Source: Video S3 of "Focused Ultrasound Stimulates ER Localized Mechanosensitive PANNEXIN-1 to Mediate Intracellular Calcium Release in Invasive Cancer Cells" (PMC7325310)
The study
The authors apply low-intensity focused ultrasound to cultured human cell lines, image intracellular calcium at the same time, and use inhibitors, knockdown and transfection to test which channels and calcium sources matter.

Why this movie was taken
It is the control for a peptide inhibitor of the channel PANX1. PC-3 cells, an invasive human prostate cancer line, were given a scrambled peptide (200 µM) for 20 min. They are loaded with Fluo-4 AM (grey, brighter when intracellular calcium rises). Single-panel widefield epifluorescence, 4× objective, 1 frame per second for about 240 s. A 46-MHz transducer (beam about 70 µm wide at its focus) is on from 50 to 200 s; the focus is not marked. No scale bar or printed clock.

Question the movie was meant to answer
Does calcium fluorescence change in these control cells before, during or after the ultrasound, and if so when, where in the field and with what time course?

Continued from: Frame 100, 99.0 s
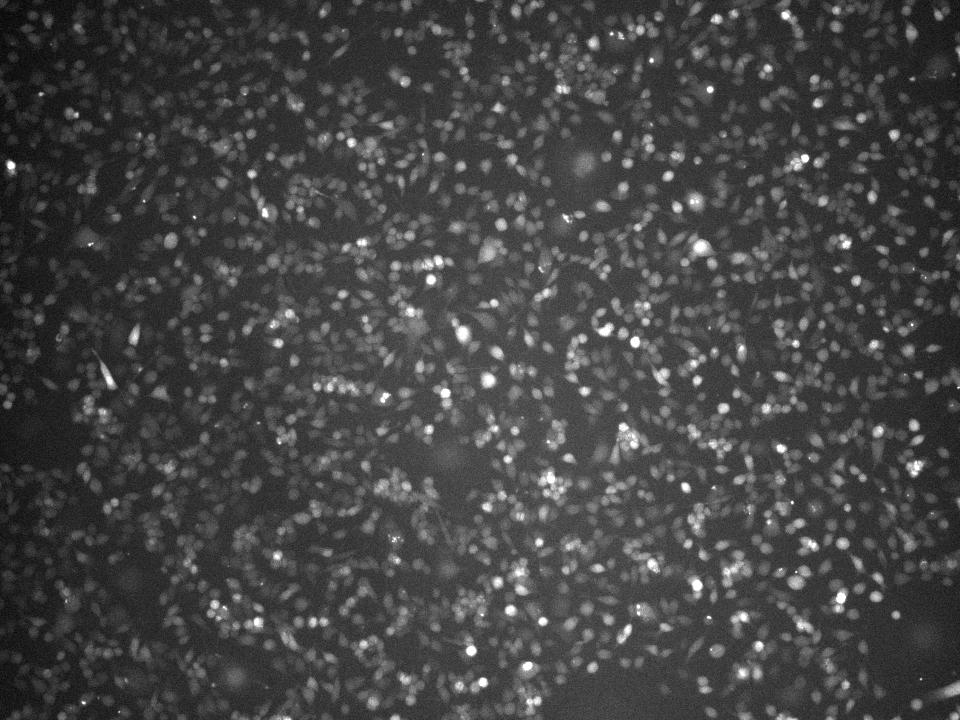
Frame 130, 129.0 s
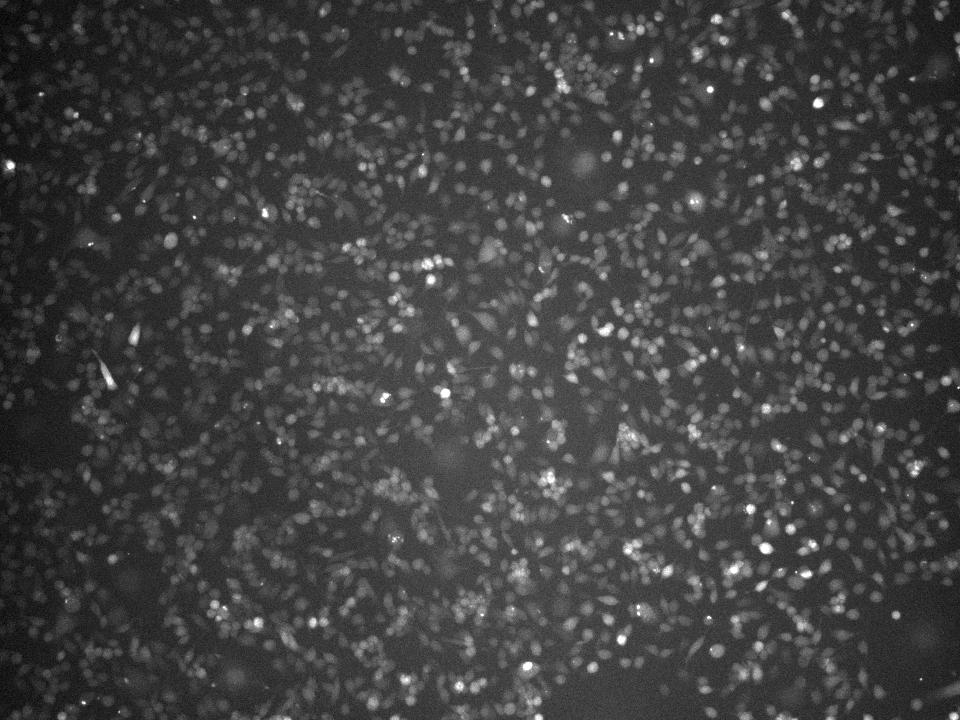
The PC-3 sheet has lost about half of its peak calcium response by 129 s while ultrasound continues, leaving scattered transients well above the baseline rate. New transients fall from roughly ten to about five per second across the field, but each still lasts close to ten seconds, so fewer cells fire rather than clearing faster. The large central cell bright since 88 s and the large rounded cell above and right of centre both recover by about 109–115 s, so even those prolonged rises were reversible.

Many of the remaining events are repeats. The large lower-right cell that fired at 71–82 s fires again at 122–132 s, an upper-edge cell fires near 64, 92 and 122 s, and ring cells right of centre fire near 87 and 115–119 s. Such roughly 30-s spacing resembles IP3-receptor oscillations in other cells, with release alternating with ER refilling; here that is a guess. It makes complete store depletion an unlikely cause of the decline.

Two touching cells below and right of centre fire together at 109–114 s, which could reflect relay or chance. Gap junctions are a less likely route, since PC-3 cells showed little dye coupling in other work [PMC11658540]. One rounded upper-right cell stays bright from 112–114 s, suggesting continued entry or weak clearance.

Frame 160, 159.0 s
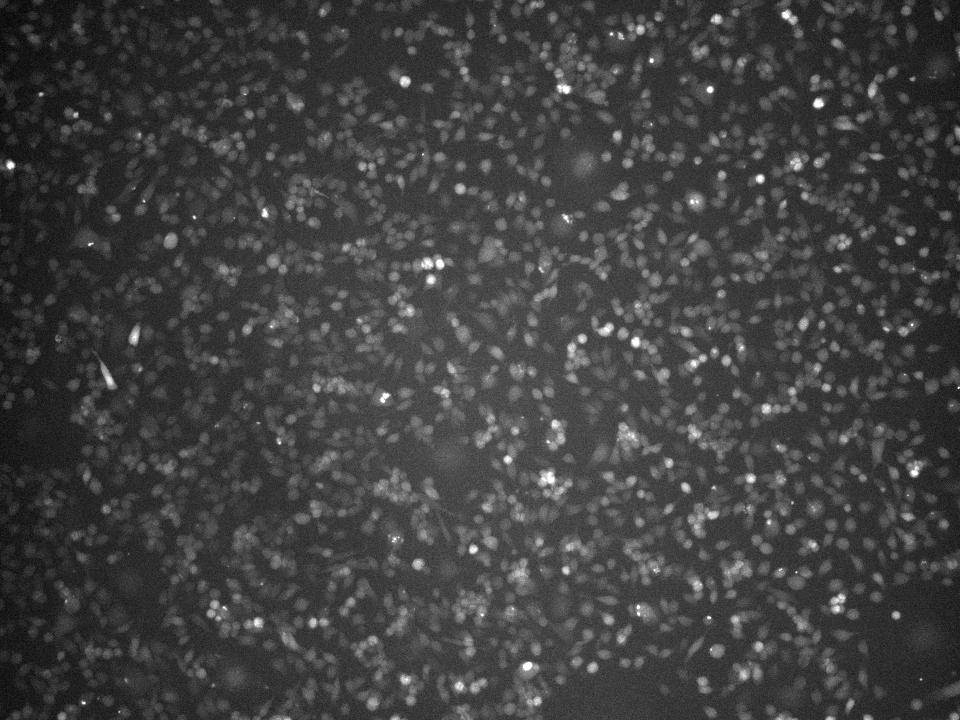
The PC-3 sheet is still producing scattered calcium transients under continued ultrasound, and its decline has slowed: the average Fluo-4 rise falls only slightly from 129 to 159 s, with no new wave. The lower-right cells bright at 129 s largely clear by 134–136 s without recruiting others beyond them, so local activity dies out rather than regenerating.

The touching pair below and right of centre tests local relay. The upper cell peaks at about 138 s and the lower at 145 s, and both are near rest by 154 s; that order would suit relay, but the same two fired almost together at 109–114 s. A changing lag fits two cells oscillating on slightly different rhythms better than one triggering the other. In the ring, one cell peaks at 138 and again at 157 s, keeping its 20-s rhythm, while two others fire together near 148 s, as they did near 115–119 s. Regular repeats strengthen the case for refilling stores or renewed entry under a stimulus that has not gone away.

A lower-right pair rises at 136–140 s and falls only slowly, and the upper-right cell noted at 114 s remains bright, suggesting slower clearance, continued entry or, for the latter, damage.

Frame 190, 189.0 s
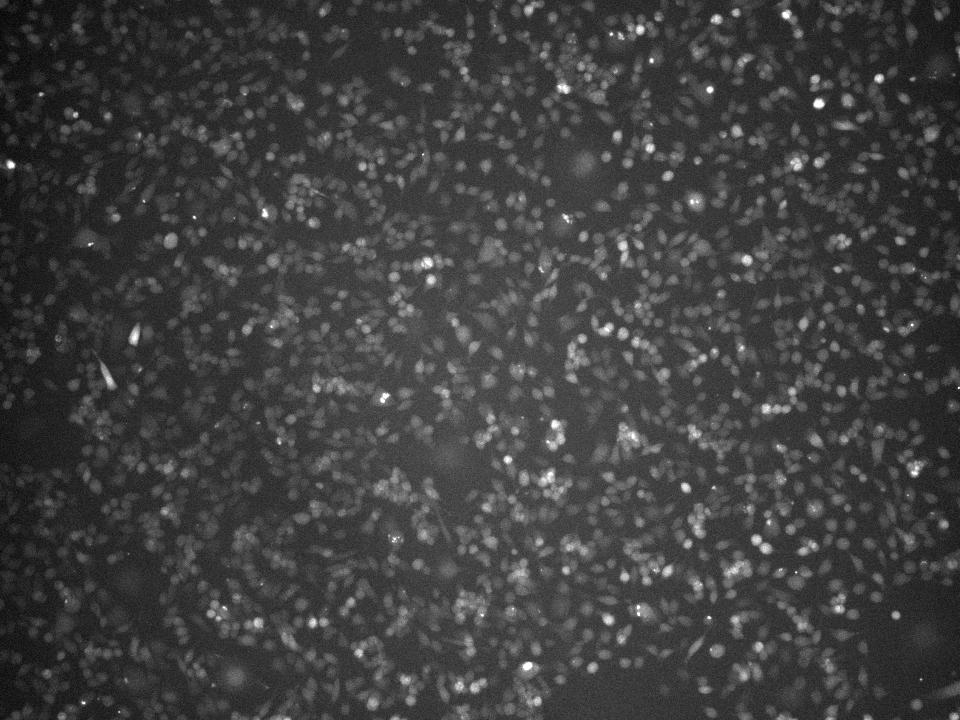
The PC-3 cells settle into a steady low level of calcium firing near the end of ultrasound: from about 165 s the average Fluo-4 rise stays at roughly two-fifths of its peak, instead of continuing to fall. Sustained firing implies a continuing drive, whether the force itself or a messenger such as ATP that is still being released.

Repeat firing is now clear and often regular. A rounded cell toward the upper right peaks at 157 s, returns near rest at 168 s and peaks again at 175 s. In the ring right of centre, one cell peaks at 157 and 176 s, and two others near 148 and 176–180 s. Spacings run from about 18 s to more than 40 s, most often near 30 s, and each cell keeps its own. These resemble receptor-driven calcium oscillations in other cells, where IP3-receptor release alternates with ER refilling; here that is a guess.

The regularly firing cells are not in step. The touching pair below and right of centre now fires 15 s apart, at 163 and 178 s, so individual clocks fit better than a travelling wave. The lower-right pair raised from 139 s dipped near 160 s, rose again by 180 s and is fading at 189 s, favouring renewed entry or release over damage. The upper-right cell bright from 114 s has not recovered.

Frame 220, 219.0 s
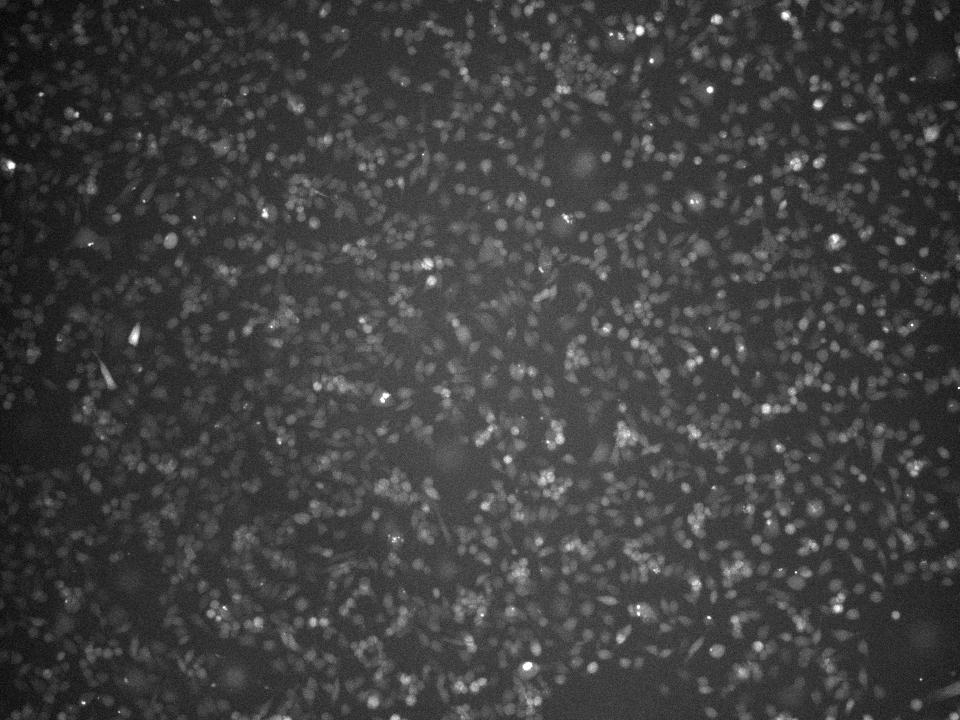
Turning ultrasound off at a nominal 200 s is followed within seconds by loss of the PC-3 calcium response. The average Fluo-4 rise had been level for 40 s and holds until about 206 s, then falls by two-thirds by 219–220 s, as firing nearly stops: new transients drop from about six per second at 200–204 s to one at 210–214 s and almost none after 215 s. A plateau ending this way indicates that ongoing stimulation was sustaining the activity. The lag of about six seconds suggests that the drive outlives the force briefly, as a diffusing messenger such as ATP or a release cycle already under way would.

Several oscillating cells fire a last time across the switch: two ring cells peak at 204 s and are near rest by 212 s, and a cell toward the upper right brightens at 209 s and fades by 219 s. The large lower-right cell peaks at 192–195 s and is near rest by 206 s. No off-response appears.

The displaced clusters also start to move at 200 s, some back toward their earlier shape; the cluster toward the right that had splayed out begins to stack up and brighten, so its brightening is overlap rather than calcium. This release fits a mechanical push maintained throughout ultrasound. One rounded cell near the right edge rises slowly without recruiting neighbours, and the upper-right cell bright since 114 s is dimming at last.

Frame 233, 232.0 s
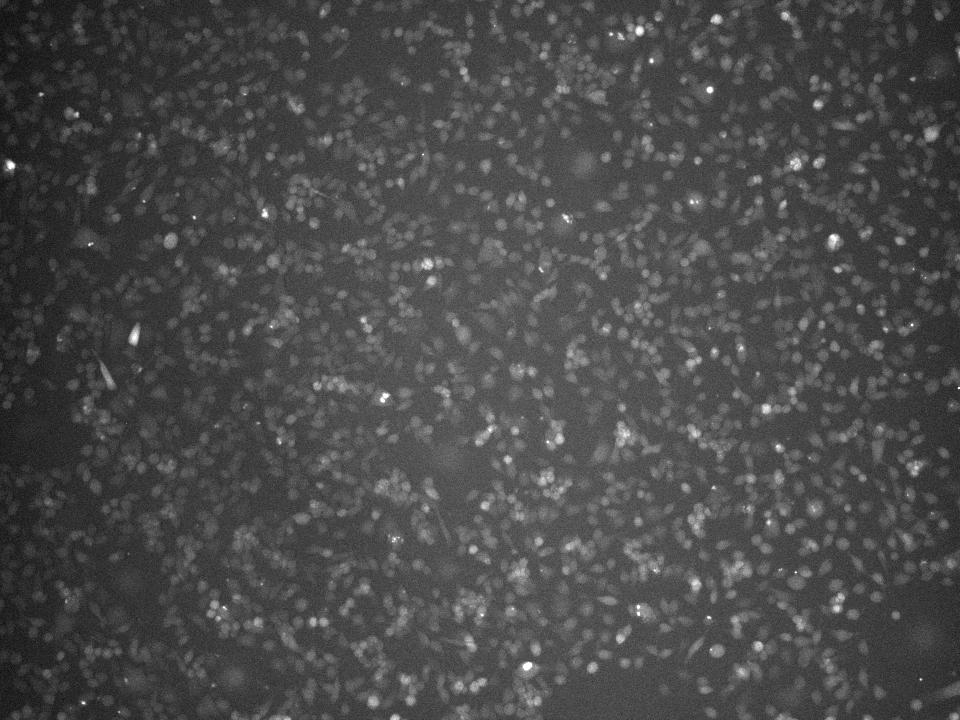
The PC-3 sheet is now close to its pre-ultrasound state, with calcium removal again dominating about 30 s after the nominal end of stimulation. The average Fluo-4 rise returns to its starting level by about 226–230 s, and from then on almost all cells hold a low, steady signal.

One cell near the upper edge, which had been firing about every 30 s during ultrasound, fires once more at about 224 s, later and more weakly than its rhythm would predict. That last pulse suggests its release machinery was still able to cycle while the drive behind it was running down. The long-bright upper-right cell keeps dimming. The rounded cell near the right edge has stopped rising and holds its level, and the cluster toward the right has almost regained its compact shape, so its brightness reflects overlap.

A growing background haze makes small drops uncertain. Most bright spots that remain hardly change, so heavy dye loading, overlap or damage explains them better than active signalling. With no rebound or late wave, the cells probably no longer receive enough messenger, perhaps ATP, to trigger release. Their recovery argues against lasting membrane injury in most responders. Whether the earlier response needed PANX1 can be judged only against the inhibitor-treated dish.

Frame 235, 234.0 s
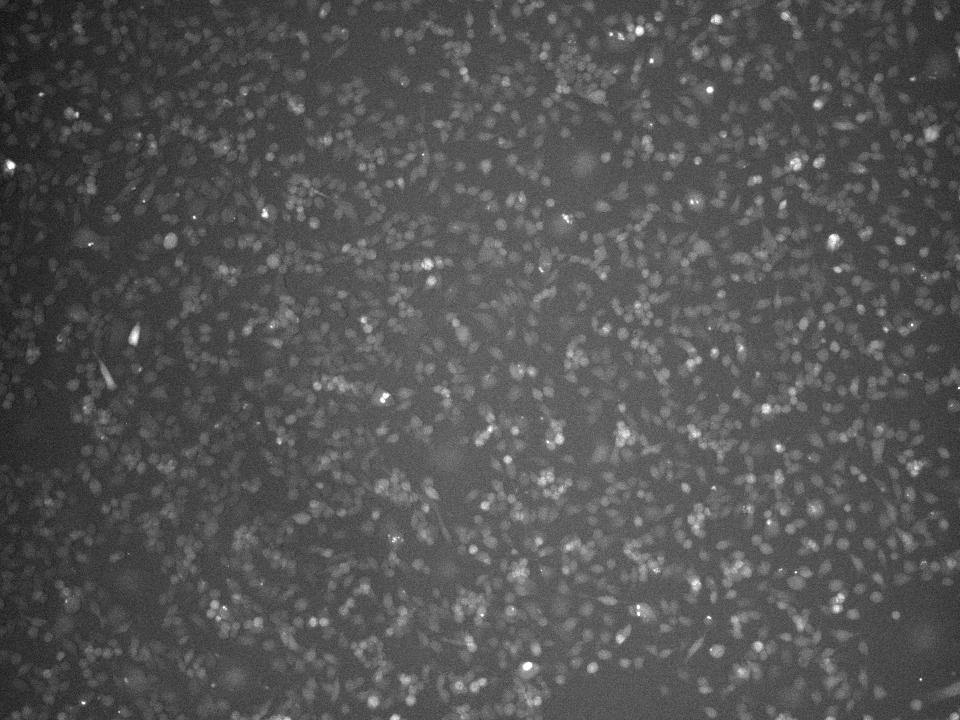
The PC-3 cells stay at rest more than 30 s after ultrasound ended: no cell or cluster switches on between 232 and 234 s, and the rounded cell near the right edge that rose late recruits no neighbours. Release and entry therefore appear balanced by pumping across the sheet again.

The field does look brighter at 234 s, mainly toward the left, but cell-free gaps brighten along with the cells, and individual cells stand out no more than before. A sheet-wide calcium rise would lift cells above those gaps, and dye leaking from cells would probably build up more slowly, so this is more likely a change in illumination or stray light than signalling. The bright spindle cells on the left hold their level over these seconds, as expected for heavy loading or steadily raised calcium rather than a transient. Two seconds cannot rule out rare later events, but nothing here suggests a delayed second response.

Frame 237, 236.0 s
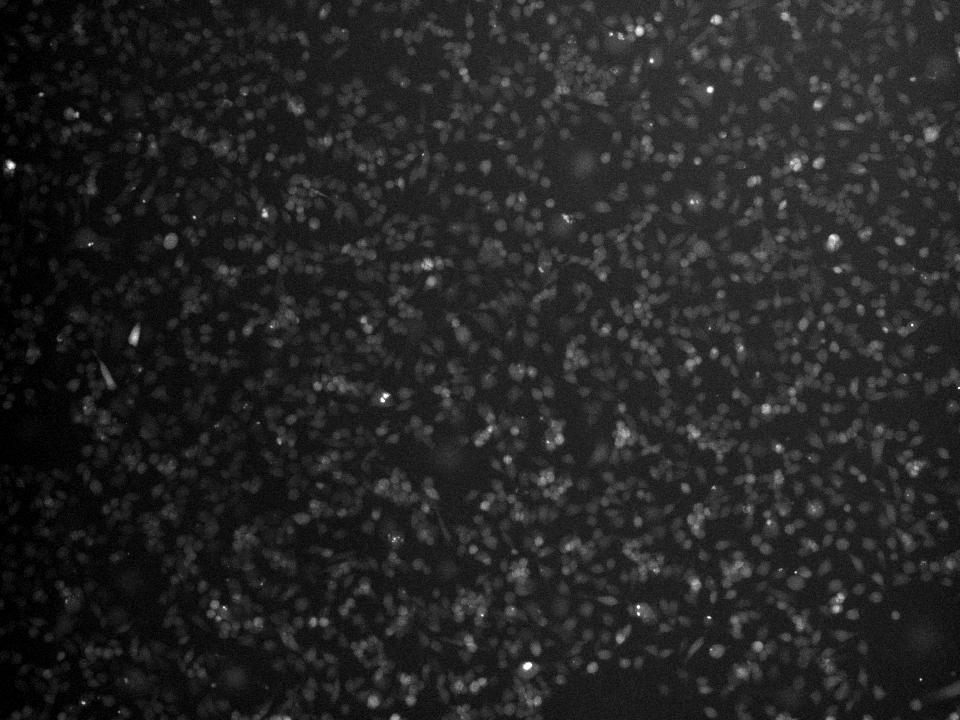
The PC-3 cells remain at rest, with no new calcium transient in any cell or cluster between 234 and 236 s. The whole field darkens by more than half within two seconds, but the cell-free gaps darken by as much as the cells, and the same bright cells and clusters stand out from their surroundings as before. Cells clearing calcium would dim individually against a steady background, so this is almost certainly a loss of stray or background light. The field is now darker than before the brightening began, so light present throughout the recording has gone as well; dye leaked from cells would not vanish from the gaps so quickly.

The compact cluster toward the right, the bright spindles on the left and the rounded cell near the right edge all still stand out, consistent with heavy loading, overlap or persistently raised calcium. About 36 s after the nominal end of ultrasound, the sheet shows no delayed response, so its calcium signalling was largely transient and reversible.

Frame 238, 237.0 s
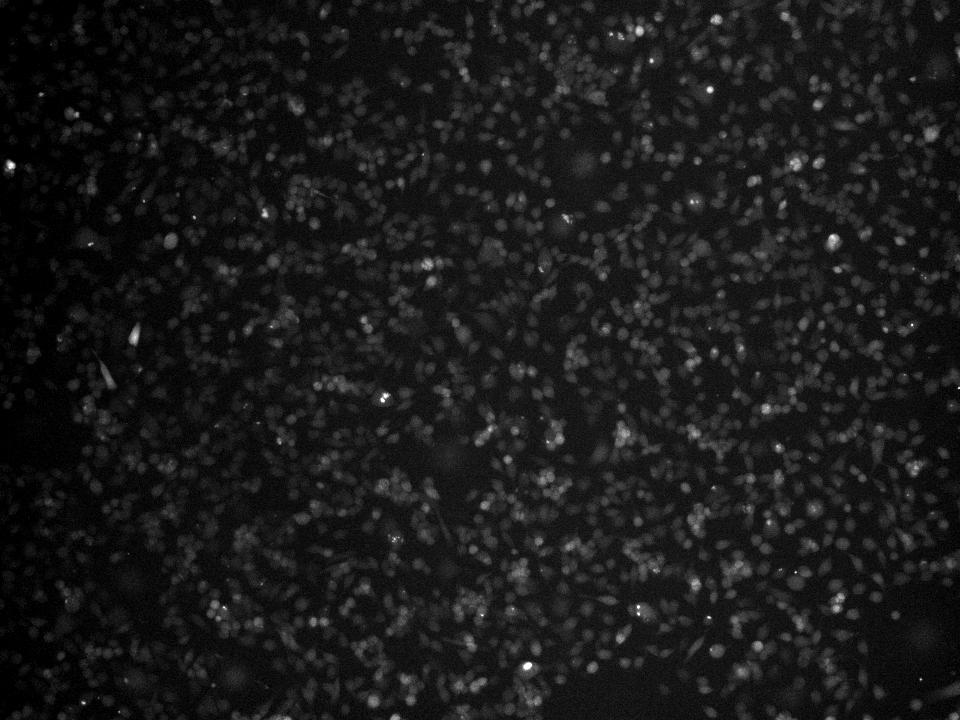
The PC-3 cells stay at rest, with no calcium transient starting or ending between 236 and 237 s. Cells stand out a little more sharply only because the cell-free gaps darken further; the compact cluster toward the right, the small groups around it and the dim majority keep their relative Fluo-4 levels. A loss of stray light explains this better than calcium removal, which would dim active cells individually and leave the gaps unchanged.

About 37 s after the nominal end of ultrasound, release and entry still appear balanced by pumping, without a delayed response. Over the movie, these control cells went from sparse spontaneous activity to widespread, patchy transients beginning about three to four seconds into stimulation, declined to a lower level of repeated firing that lasted as long as ultrasound did, and fell quiet within about 25 s of its end. That course fits a messenger such as ATP being supplied while the cells are stimulated, with partial desensitisation, but this dish alone cannot show that PANX1 was required.

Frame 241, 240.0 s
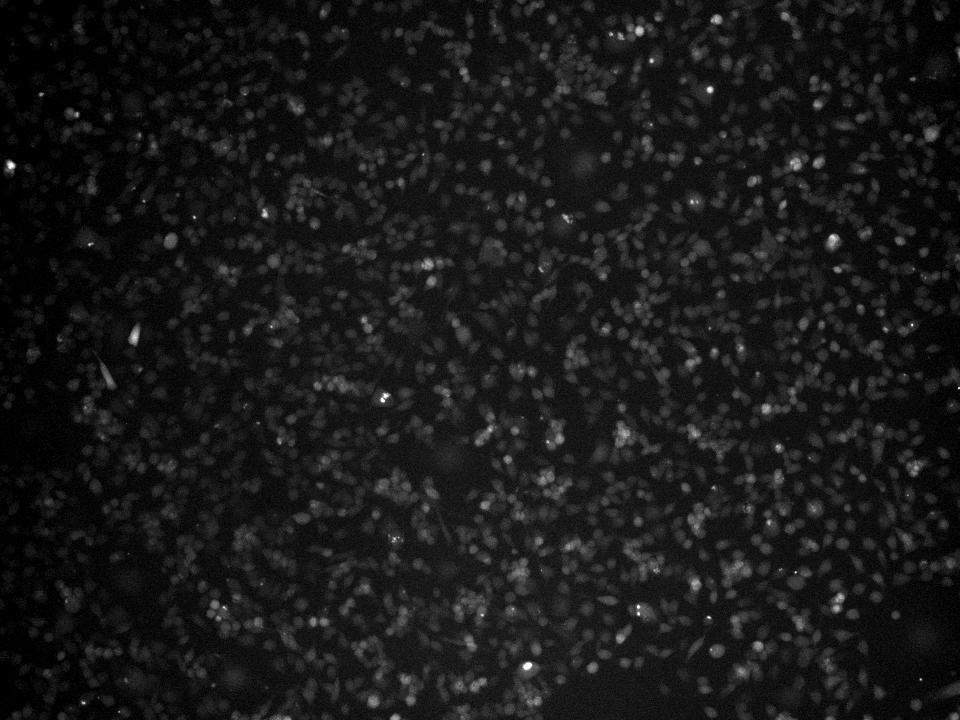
The PC-3 cells end the recording at rest, about 40 s after the nominal end of ultrasound, with no calcium transient starting between 237 and 240 s. The compact cluster toward the right, the groups around it and the bright spindles on the left keep their Fluo-4 levels, and no cell changes beyond the noise in the way the isolated transients before stimulation did.

The lack of activity suggests that any released messenger has been cleared or diluted below threshold, and that pumping now matches entry and release. The mechanical recovery is less complete: the cluster toward the right has nearly regained its original stack, whereas the rosette left of centre is still a row, so calcium has returned to rest even where cells remain displaced. Their displaced arrangement is therefore not by itself enough to keep them firing. Thirty to forty seconds of quiet cannot show whether the cells have regained full sensitivity, since their stores or receptors might still be recovering; a second ultrasound exposure would test that.

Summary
PC-3 cells normally keep cytosolic calcium low by pumping it out or into the ER, so opening a channel in either membrane can raise it within seconds. From 0 to 49 s the sheet rested, with only sparse single-cell transients. At 49–50 s ultrasound visibly pushed some cells and clusters. Calcium rises began at about 53–54 s, strongest around the centre, and were widespread by 61 s. About six in ten tracked cells fired at least once, each transient lasting around ten seconds. The average response levelled off from about 76 to 88 s, fell by half by 129 s, then held at roughly two-fifths of its peak from 165 to 205 s, kept up by repeated, often regular firing. After the nominal end (200 s) it held for about six seconds, then fell by two-thirds by 220 s and reached baseline by about 230 s. A messenger such as ATP, supplied while stimulation lasts and acting on unequally sensitive cells, fits this course; partial desensitisation would explain the early decline. Neither was measured, and the brightest cells saturate, so their peak sizes cannot be compared.

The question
The movie answers clearly that calcium fluorescence changes, and only partly how the signal spreads. Before ultrasound, changes are rare and isolated (for example 0–18 s, 38–46 s, 47–49 s). During it, responses begin three to four seconds after nominal onset. A central region leads by a few seconds, then cells switch on across the field, fewest on the left, with no trackable front: first responses near and far from the centre differ by only three to four seconds at the median. The centre does not recover before the edges respond. Afterward, firing nearly stops by 210–215 s, with a last single-cell pulse at about 224 s. The same fall after 200 s occurs in the study's untreated PC-3 movie (Video S1), and its HEK 293T movie (Video S2) shows no comparable response. Brightness changes at 25 s and 226–237 s are optical. PANX1's role requires the inhibitor-treated dish.

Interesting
Response tied to the stimulus: after 40 s of steady activity, firing ends within about ten seconds of ultrasound off. This suggests continuing release or force, not one wave running its course. I am confident of the timing, less of the messenger. Varying the exposure length, with apyrase and extracellular ATP imaging, would test it.

Calcium oscillations: about one tracked cell in five fires at least twice and about 6% four or more times, commonly every 25–35 s, one ring cell every 20 s. Regular cells are out of step, and two touching cells change their lag from near zero to about 15 s, so separate clocks fit better than relay. I am confident of the rhythm. In earlier PC-3 work, 2-APB, which blocks both TRP channels and IP3 receptors, abolished the ultrasound response [PMC5545605]; a selective IP3-receptor block would test ER release cycles here.

Mechanical push: clusters shift at 49–50 s, deform further while ultrasound is on, and move again at 200 s. A stacked cluster toward the right splays out and then nearly regains its shape, while a rosette left of centre stays a row. Sustained radiation force or streaming is the likely cause, and a recording gap is not needed. Whether this movement triggers signalling is open; beads and flow barriers would help.

